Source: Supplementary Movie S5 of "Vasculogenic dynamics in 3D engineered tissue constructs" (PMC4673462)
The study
The authors seed human umbilical vein endothelial cells (HUVECs) with human neonatal dermal fibroblasts (500,000 and 100,000 per scaffold) in fibrin on macroporous PLLA/PLGA scaffolds, hold the scaffolds on pins, and film them live by confocal microscopy to study how the endothelial cells organise over days.

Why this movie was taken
The text does not cite it individually; from the file order and the close-up view, it probably belongs to the part examining how connections between endothelial structures arise, in untreated constructs. One panel, one field. Red is most likely RFP-expressing HUVECs; fibroblasts are presumably present but not visible. Each frame should be a z-projection of a confocal stack. The methods give 1 frame per hour, with media changes and stack resetting after 48 h in longer runs, so the view may jump; many file frames are repeats. No clock or scale bar is visible in the frames supplied; the day after seeding is not stated.

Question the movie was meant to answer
How do the shape, size and arrangement of the endothelial structures change over time, and are connections between them gained, lost or kept?

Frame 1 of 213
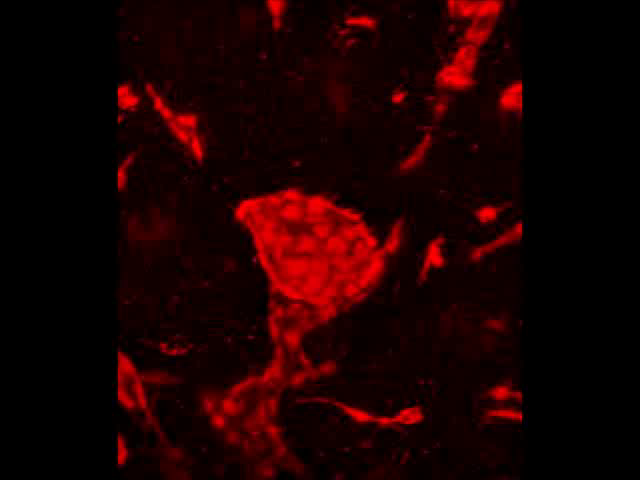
Endothelial cells (HUVECs) are self-assembling into a vessel-like network inside fibrin, on a porous polymer scaffold they share with dermal fibroblasts. Only the HUVECs, most likely reporting through RFP, are visible. On the same kind of scaffold, HUVECs with dermal fibroblasts first gather into clusters, which then sprout into microvessels, and part of the lumen perimeter becomes lined by alpha-smooth-muscle-actin-positive, probably fibroblast-derived, mural-like cells [PMC4709933]. The movie asks whether such structures reshape, and whether they gain, keep or lose links.

Assembly here is already under way but uneven. Many HUVECs have gathered into one broad, cobblestone-like body, with rounded cell-sized bright patches packed inside a continuous rim; it is probably at the cluster stage. Its smooth edges and drawn-out corner suggest tension between anchor points, probably fibrin or scaffold struts. The body narrows into a multicellular neck that joins a looser, branching cell group, so one major connection already exists. A slender cell touches its flank and may be a bridge or sprout beginning. Around it, single spindle-shaped cells and short cords remain separate, and a clear gap lies between the drawn-out corner and the nearest elongated cell. The projection cannot show whether the body is a solid aggregate, a folded sheet or a hollow, dilated vessel.

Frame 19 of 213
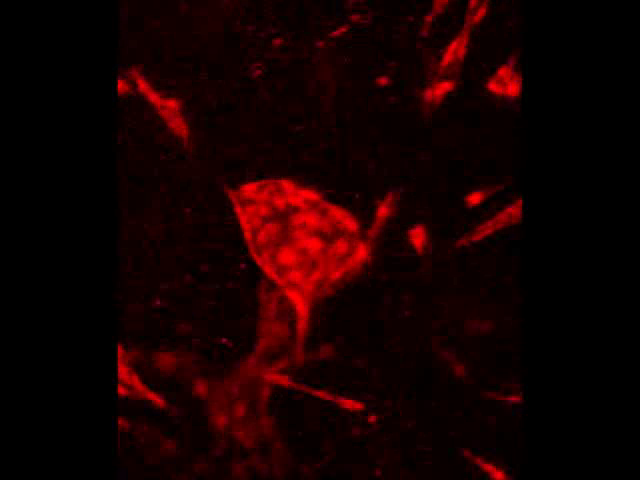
The endothelial body is putting out a new sprout while keeping its older connection. Its lower margin first tightens into a point, then a thin process emerges and lengthens into a tapering, broad-based extension beside the neck. This is probably an endothelial cell advancing through fibrin by actin-driven protrusion and integrin traction, with followers or membrane drawn in behind it. Cells redistributing under tension from the neck could give the same funnel shape.

The sprout heads toward the junction of the neck and lower cell group, but fusion is not shown. The neck and lower group dim together, so they may have sunk deeper or lost label rather than cells; the link still appears continuous.

The body is starting to protrude on its other side too, since the drawn-out corner now ends in a fine tip pointing at the nearest elongated cell. That cell has briefly reached toward the corner and drawn back. The long spindle cell below straightens and its near end now overlaps the neck's junction, a possible new contact. The flank cell stays attached. The isolated cell beyond it shortens and rounds, and the trailing cell of the upper cord withdraws toward the cord, widening the gap to the body.

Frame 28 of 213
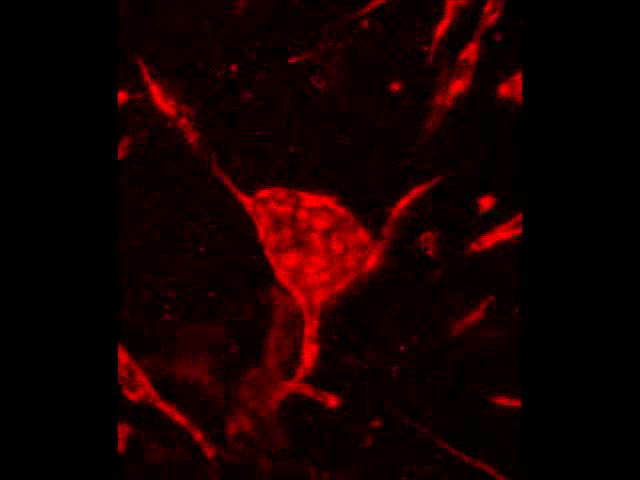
The endothelial body is now linking with its neighbours at several points. The lower sprout has reached the junction region and meets the spindle cell there, first as a thin tip and then as a thicker, apparently continuous strand, while the spindle cell shortens. Thickening after contact suggests that cell material moved in along the first process and that the contact bears tension, with VE-cadherin junctions probably forming; overlap in depth could still mimic fusion. The older neck persists faintly alongside.

At the opposite corner, the fine tip already pointing outward is answered by a long process from the neighbouring elongated cell, and the corner's own sprout then lengthens until the gap is nearly closed. This mutual approach fits guidance by fibrin strained between them, as mechanical models of endothelial networks predict [PMC4133044], or by soluble cues.

The flank cell stays attached and lengthens outward, so it now looks more like a sprout, and the upper cord reaches back toward it, partly reversing its withdrawal. The rounded isolated cell turns dim and patchy, possibly dying. The body keeps its cobblestone texture, but its compact part already covers about an eighth less area than at the start.

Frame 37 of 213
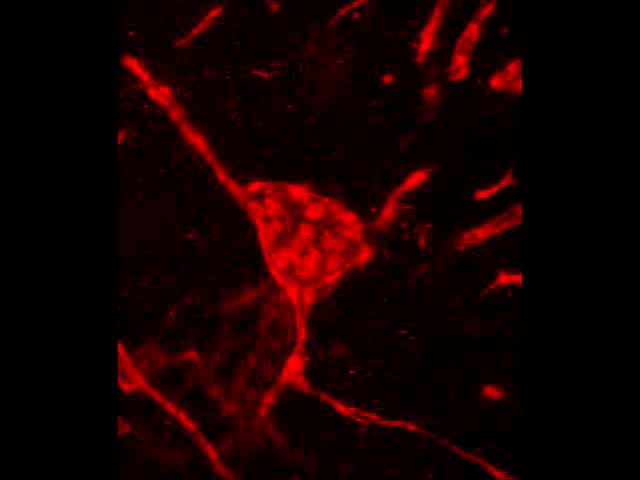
The body is consolidating two links while losing a third. At its drawn-out corner, the fine processes that nearly met are now one continuous cord, thin at first and then thick along its length. Cell bodies probably moved in along the first bridge, pulled straight by tension at both ends.

Below, the spindle cell re-extends toward a long, fine process arriving from a distant neighbour. The gap between them fills, giving a continuous strand that ties the body to a more remote structure through the sprout's junction. The sprout itself thins as its bright bulge shifts down to this junction, consistent with a cell migrating along it. The older neck frays into faint strands, so the new sprout is now the main route, unless the neck has only gone out of focus.

The flank cell first stays joined, then shortens and separates, so it was probably a separate cell in temporary contact rather than a sprout. The upper cord also retracts, leaving a rounded remnant behind.

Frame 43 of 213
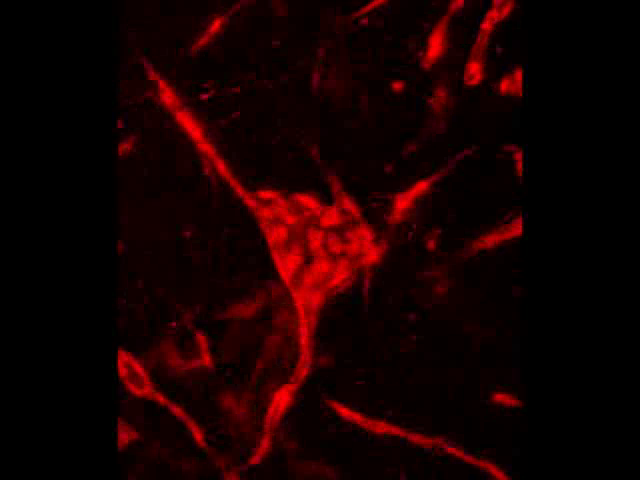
The network is swapping one link for another while the endothelial body's outline becomes less taut. The strand to the remote neighbour breaks at the sprout's junction first, and its freed end pulls back as a tapered tip, so the earlier "consolidated" link was only temporary. Weak junctions giving way under traction would explain this. The sprout meanwhile stays attached to the body, thickens into a smooth cord and lengthens toward the neighbouring lower strand. Its tip comes close to that strand's thinning end, but fusion is not clear.

The body then loses part of its rounded rim: its upper edge notches inward, a pointed process rises there, and a fine spike appears on the opposite side. Cells are probably turning from packing to protruding, perhaps as tension shifts after the break. The drawn-out corner's cord holds, while its far end tapers. The flank cell stays separate and sends a long process away from the body. The lower strand's end opens into a clearer loop, a possible lumen or simply cells encircling a gap.

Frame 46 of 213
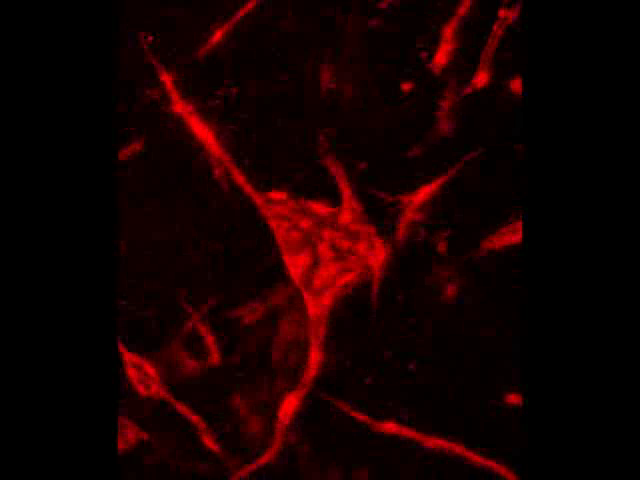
The endothelial body is shifting from packing to sprouting, and a broken link is being probed again. The process above its upper notch is now a thicker, longer sprout, and the spike on the opposite side has lengthened, so both were real protrusions. Between them the rim looks straighter and the rounded bright patches give way to finer, elongated ones. Cells inside may be stretching toward the sprouts, though a small focus change could also alter this texture.

The flank cell, separate last time, branches at its near end and sends fine processes back toward the body, stopping just short. The broken strand's freed end re-extends a thin tip almost to the main sprout. Both suggest that lost contacts leave cells still searching, probably along aligned fibrin or soluble cues. The main sprout straightens and advances past the lower strand's thinning end, where they may touch.

The drawn-out corner's cord holds. The lower strand's loop is narrower and partly filled, which weakens the lumen reading.

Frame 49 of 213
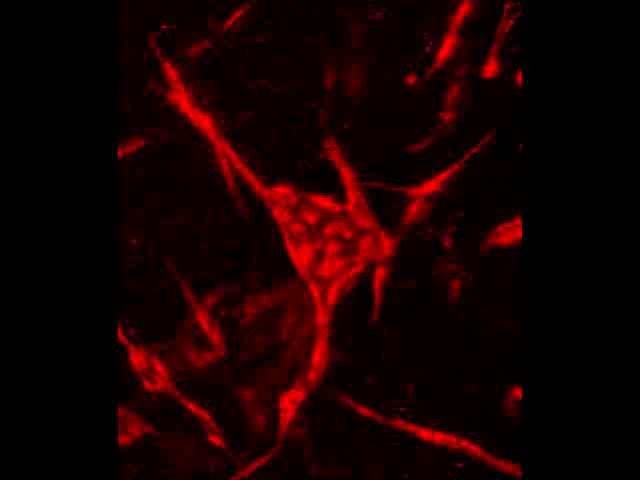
The flank cell is turning its search into contact. One of its fine processes now runs as a straight, taut thread to the side of the body's upper sprout, and its shorter branch thickens and nearly reaches the body's nearest corner. A thread this straight is probably anchored and under tension, as in the early stage of the drawn-out corner's bridge, though overlap in depth remains possible.

The body is also still sprouting. The spike on its opposite side has thickened and lengthened, and the drawn-out corner's cord now bears a clear side branch where there was only a faint stub, so cords as well as the body can initiate protrusions.

Rounded patches have reappeared inside the body, so the earlier stretching of its cells was at most temporary, or a focus effect. The main sprout's base now splits into two strands around a dark cleft, perhaps cells separating or an early cavity. Its lower bulge widens while the link beyond thins, and the broken strand's tip stays short of it.

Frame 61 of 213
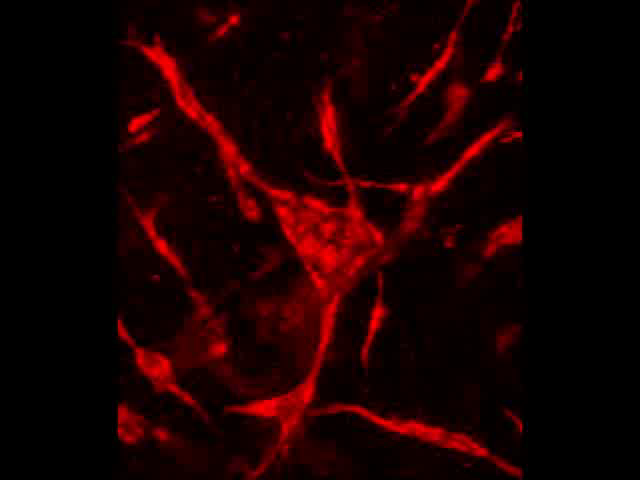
The network regains its lost link while cells move out of the endothelial body. The main sprout's bulge spreads into a three-pronged foot, and the broken strand's freed tip then creeps back until it runs continuously into one prong. Both sides advanced, so renewed probing probably rebuilt the contact, though junctions cannot be confirmed. Another prong points toward the lower strand, whose thin end has retracted.

Cell bodies appear to be travelling along the sprouts. The upper sprout's thick part moves outward on a narrowing stalk, and the corner cord's side branch gains a rounded end. The opposite spike forks, detaches and becomes a separate spindle cell, so it was probably a departing cell rather than a lasting sprout. The body's compact part now covers only about three fifths of its starting area or less, which fits cells leaving it, although movement out of the imaged depth would also shrink it.

The flank cell's broad branch now meets the body's corner faintly, but its thread continues past the upper sprout's stalk, so my reading of an anchored end there is doubtful. The cleft at the main sprout's base closes, weakening the cavity idea, and the body's texture turns finer again.

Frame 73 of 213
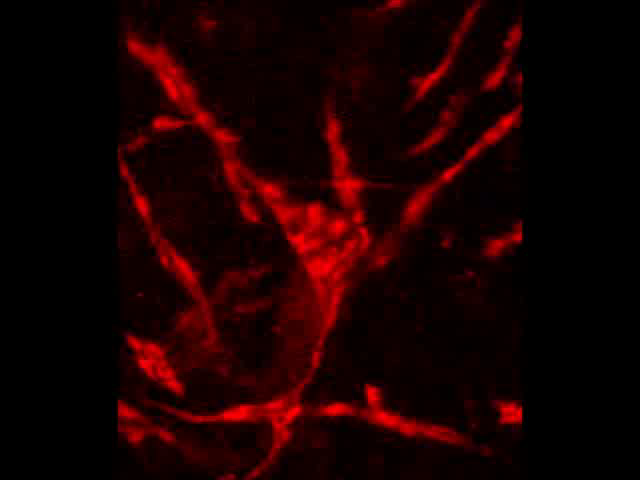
The network is exchanging cells as well as contacts. The spindle cell that left the endothelial body extends a long leading process to the remote strand, and its body follows until it sits there as a short stub. It probably found the strand along fibrin and adhered, so one structure can feed another by single-cell migration.

The main sprout first carries a bright bulge, then thins to a fine cord as its base draws the body into a funnel. The link holds, probably under tension. Its foot briefly joins the lower strand's process, but that contact breaks and the lower cell shortens, while the foot's prong carries on past it as a long tapering process toward the mesh-textured group beyond. The remote strand's far end withdraws.

A small cell beside the drawn-out corner's cord attaches to it, while a long neighbouring strand extends to meet the cell's other side, apparently starting a new loop. The flank cell's thread fades as its body realigns toward the endothelial body, where contact remains faint. The upper sprout's base thickens again, so the outward cell movement I described was not sustained.

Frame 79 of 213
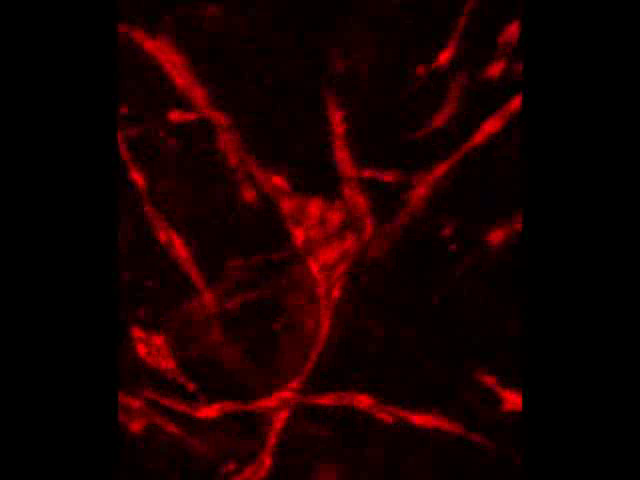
The network is absorbing a migrating cell and strengthening one bridge, while an incipient loop fails. The short stub on the remote strand disappears early, leaving a smoother, continuous strand with a bulge nearby. The migrant probably flattened along its new neighbours, though it could also have left the imaged depth.

The flank cell's thread to the upper sprout, which had faded, thickens into a short cross-strand, beginning beside the upper sprout. As at the drawn-out corner's bridge, cell material probably moved in along a first process. The main sprout also thickens, and the small gaps in its foot close, so this junction is consolidating; a cleft reopens at its base, without showing a lumen.

Beside the corner cord, the small cell's outer contact fades and is then lost, but the cell stays drop-shaped and tethered to the cord by a short stalk, so only the loop fails. Fine processes from the mesh-textured cell group now lie alongside the foot's long prong and nearly or just touch it.

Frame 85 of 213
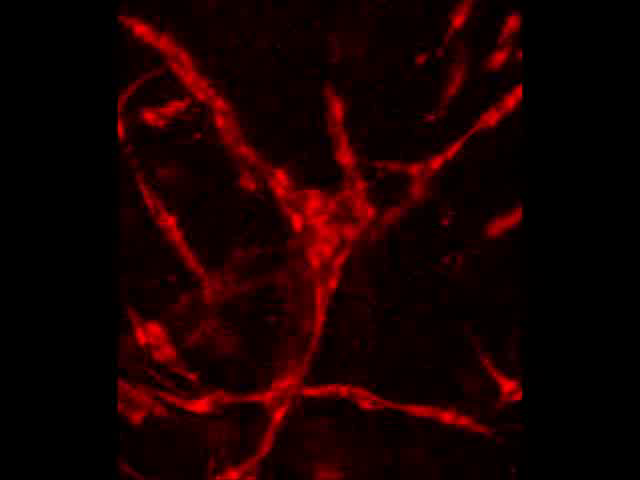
The corner cord loses its small side cell while the neighbouring long strand builds a more direct bridge. The side cell first rounds up and separates from the cord, then re-elongates toward it, stopping at or just short of contact. Meanwhile the long strand sends a fine arching process past it, apparently onto the cord further out. My note that this loop had failed was therefore premature: the strand probably kept searching and found the larger structure itself, though depth overlap could mimic contact.

The flank cell is also shifting its attachments. Its cross-strand first withdraws from the upper sprout, then reaches back as a thinner process, so the earlier thickening did not secure that link. Its lower branch instead grows thicker and clearer toward the endothelial body, nearly enclosing a small mesh.

The body narrows toward the main sprout, consistent with continued tension or cell redistribution, though the sharper late view may exaggerate this. The sprout and its junction persist.

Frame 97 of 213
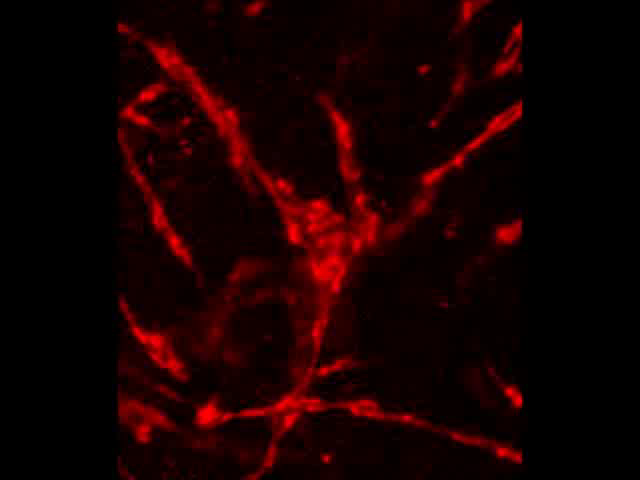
The network keeps its main axis while pruning side contacts. The flank cell's cross-strand withdraws early and does not return, opening the small mesh it had nearly enclosed. Its dimmer lower branch still leads toward the endothelial body, so that contact outlasts the thread.

The main sprout holds, and just above its foot a fine side process emerges, lengthens and thickens. This may be a new sprout or a cell departing, since its base is now barely attached. The remote strand extends its far end, whereas the opposite prong loses its reach toward the mesh-textured group and rounds into a bulb, consistent with traction pulling back a weakly held end.

Beside the corner cord, the small cell's outer end meets the long strand's arch, but its inner part becomes speckled, possibly fragmenting. The arch thickens, then its tip ends short of the cord, so the bridge I favoured was transient or only overlap. The long strand's other end also retracts, suggesting that this cell reaches out without securing either end.

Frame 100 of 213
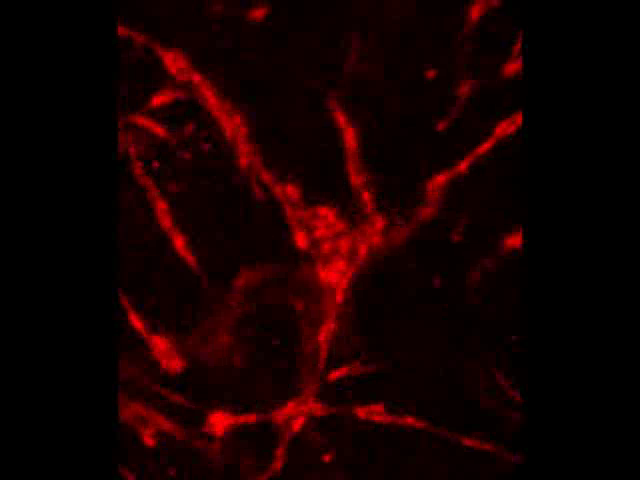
The endothelial network keeps its layout, but the main sprout's junction is thinning and may be weakening, while the upper side of the body holds firm. The sprout's lower stretch, a sharp cord before, is now a dim, diffuse link to the foot. The remote strand and the opposite prong also thin just where they join the foot. Other endothelial structures stay as bright as before, and the corner cord keeps its full link to the body, so a general dimming of the field does not explain this. Cells may be drawing their mass apart under traction, leaving fine connections that could break or refill, although the foot alone may have moved slightly in depth.

The side process beside the foot now lies clearly apart and reaches outward, which favours a separate or departing cell over a lasting sprout. The flank cell's lower branch looks brighter and more continuous toward the body, and the upper sprout still joins it. Beside the corner cord, the small cell and the long strand's arch separate where they met, so that contact was also brief.

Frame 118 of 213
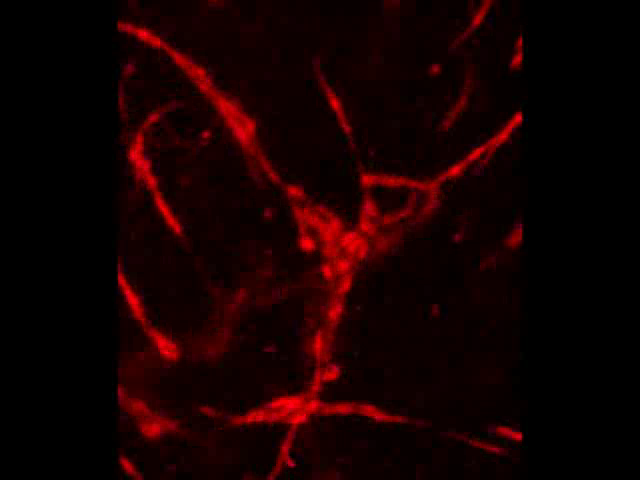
The endothelial network strains and then repairs both ends of its main axis, pulls one neighbouring cell into its main junction and closes a mesh beside the body. The main sprout's link to the foot first thins further, almost parting by frame 106, then refills to a sharp cord by 112. The bulbed cell on the foot's opposite prong meanwhile elongates, slides inward and packs against the foot, leaving only a small fragment behind. Contractile shortening along the existing link probably reeled it in, although active migration would look similar. The corner cord likewise narrows almost to a gap where it meets the body at 109 and then refills partly, so the lasting links seem to survive by repair rather than by never weakening.

The side process beside the foot rounds up and meets the main sprout, reversing its apparent departure. A fine cross-strand grows from the upper sprout to the flank cell and thickens into a strut while the lower branch persists, enclosing a small mesh; the outer sprout thins meanwhile. Beside the corner cord, the small cell breaks into speckles and vanishes, probably dying, while the long strand's arch remains. The body, now roughly a third of its starting area, merges below into a thicker sprout base. The remote strand thickens near the foot but breaks from its outer piece.

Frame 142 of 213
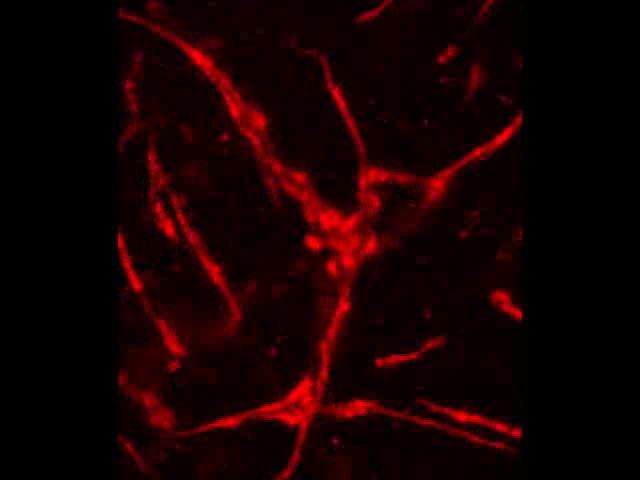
The network keeps its main axis while its side cells change partners. The side cell that had rounded against the main sprout elongates outward, lets go and travels away as a free spindle, probably pulling along fibrin, so its earlier attachment was only a stop. The foot meanwhile extends its reach. The remote strand rejoins an outer piece, and the opposite prong sends a long, thin process to, or just short of, the mesh-textured group.

At the small mesh, the flank cell's lower branch withdraws while the cross-strand holds, so for now the strut carries this link. The upper sprout beyond it also lengthens and thickens.

The long strand gives up its arch and extends its opposite end until it meets a dim, deeper strand that runs beside the body, probably a remnant of the structures around the old neck. It also puts out a short branch, which grows into a parallel, nearly separate arm, perhaps two adjoining cells pulling apart. The endothelial body narrows as the corner cord's base thickens, consistent with cells moving from packed body into cord.

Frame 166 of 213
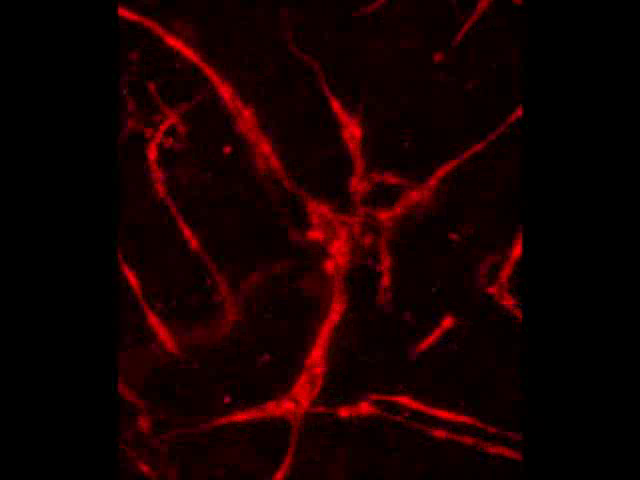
The endothelial body is giving way to a cord hub as its cells redistribute. The foot's wedge of cells draws up alongside the main sprout and merges with it into one broad, tapered cord, while the body loses many of its rounded cells and its compact part falls to about a fifth of its starting area. Collective migration or contraction along the existing link could do this. Fine dark gaps in the thickened cord are not enough to show a lumen. The corner cord smooths, but its stretch nearest the body thins.

The flank cell's cross-strand thins early, and its lower branch then thickens until it reaches the body and the upper sprout's base, so the main route switches from strut to branch. From this new contact a process steadily lengthens into the open gel, so junctions also seed sprouts.

The long strand's parallel arm is no longer distinct. Its lower end stays against the dim, deeper strand, which continues as a faint arch toward the body; this arch belongs to that older strand rather than being a new process. A parallel neighbour reaches the remote strand. The free spindle moves outward, shortens, then re-elongates and turns partly back, still unattached.

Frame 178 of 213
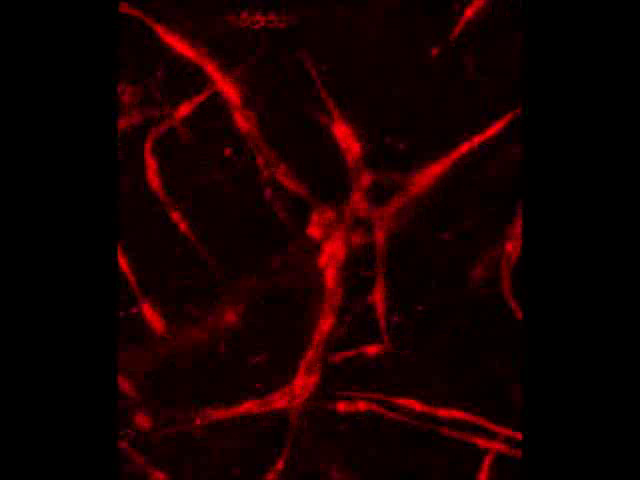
The network is recapturing its free spindle cell and may be gaining a cord-to-cord bridge. The process seeded at the flank cell's junction lengthens into a fine tip behind a bulge, probably a cell body moving along it. Meanwhile the spindle swings round and glides back until its rounded end meets that tip, while its other end points toward the main sprout. This mutual approach resembles the corner cord's original bridge and fits guidance by strained fibrin or soluble cues; a junction is not yet shown.

The long strand's upper end now reaches the corner cord, first as a thread and then as a thicker branch. Its searching may have found a new partner, but a very faint thread seems to run on beyond the cord, so it could also be crossing at another depth. Its lower end withdraws from the dim, deeper strand, which itself remains. The remote strand's link to the foot fades to a near gap. The flank cell's upper cross-strand retracts early, leaving only a faint trace, while its lower branch stays the main route.

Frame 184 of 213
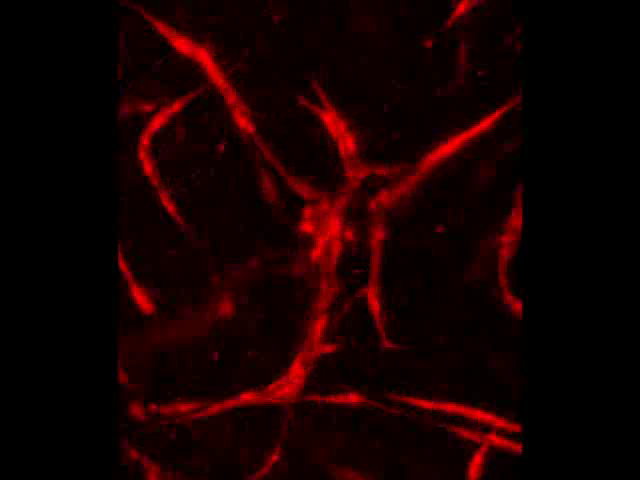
The free spindle cell docks on the main sprout, though not where I expected. It leaves the flank sprout's tip and soon appears as a short stub on the main sprout, which then shortens. Contact with the flank sprout was therefore a stopover rather than a bridge; the cell may be adhering to the cord or only standing more on end within the projection. The flank sprout meanwhile sends an arching side branch from its bulge toward the same cord, faint where it might join.

The remote strand's bulbed end quickly closes its gap and runs continuously into the foot, then narrows as though stretched. Its outer side thins, suggesting that its cell moved inward, while the parallel neighbour retracts. The opposite prong extends as two fine strands.

The flank cell's cross-strand sharpens and thickens as its lower branch loses clear contact with the body, so neither route is fixed. The upper sprout shortens into a forked tip. The long strand's thread is first seen running on clearly past the corner cord, and its branch then tapers almost to a gap, so it probably crosses or only brushes the cord rather than bridging to it.

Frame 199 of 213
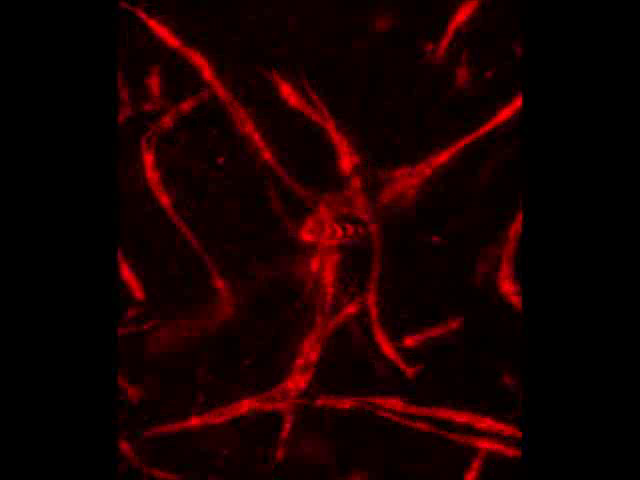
The network releases its docked spindle cell and gains a cord-to-cord bridge. The stub on the main sprout lengthens outward, lets go, crosses the flank sprout and emerges on its far side as a free spindle. It was therefore a migrating cell making brief contacts; it may have used the sprout as a track or passed at another depth.

The flank sprout's faint side branch first shortens and then returns as a thick strand running into the main sprout, enclosing a mesh. Cell material probably moved in as the process found the cord again. The sprout's tip also advances, while its base comes to lead to the upper sprout's root as the flank cell's cross-strand is lost, another exchange of partners.

The upper sprout sends out a bulged arm, and the long strand's lower end returns to the dim, deeper strand it had left. The remote strand and its parallel neighbour rejoin the inner piece, though its link to the foot thins. Repeating arcs in the body are probably a scanning artefact.

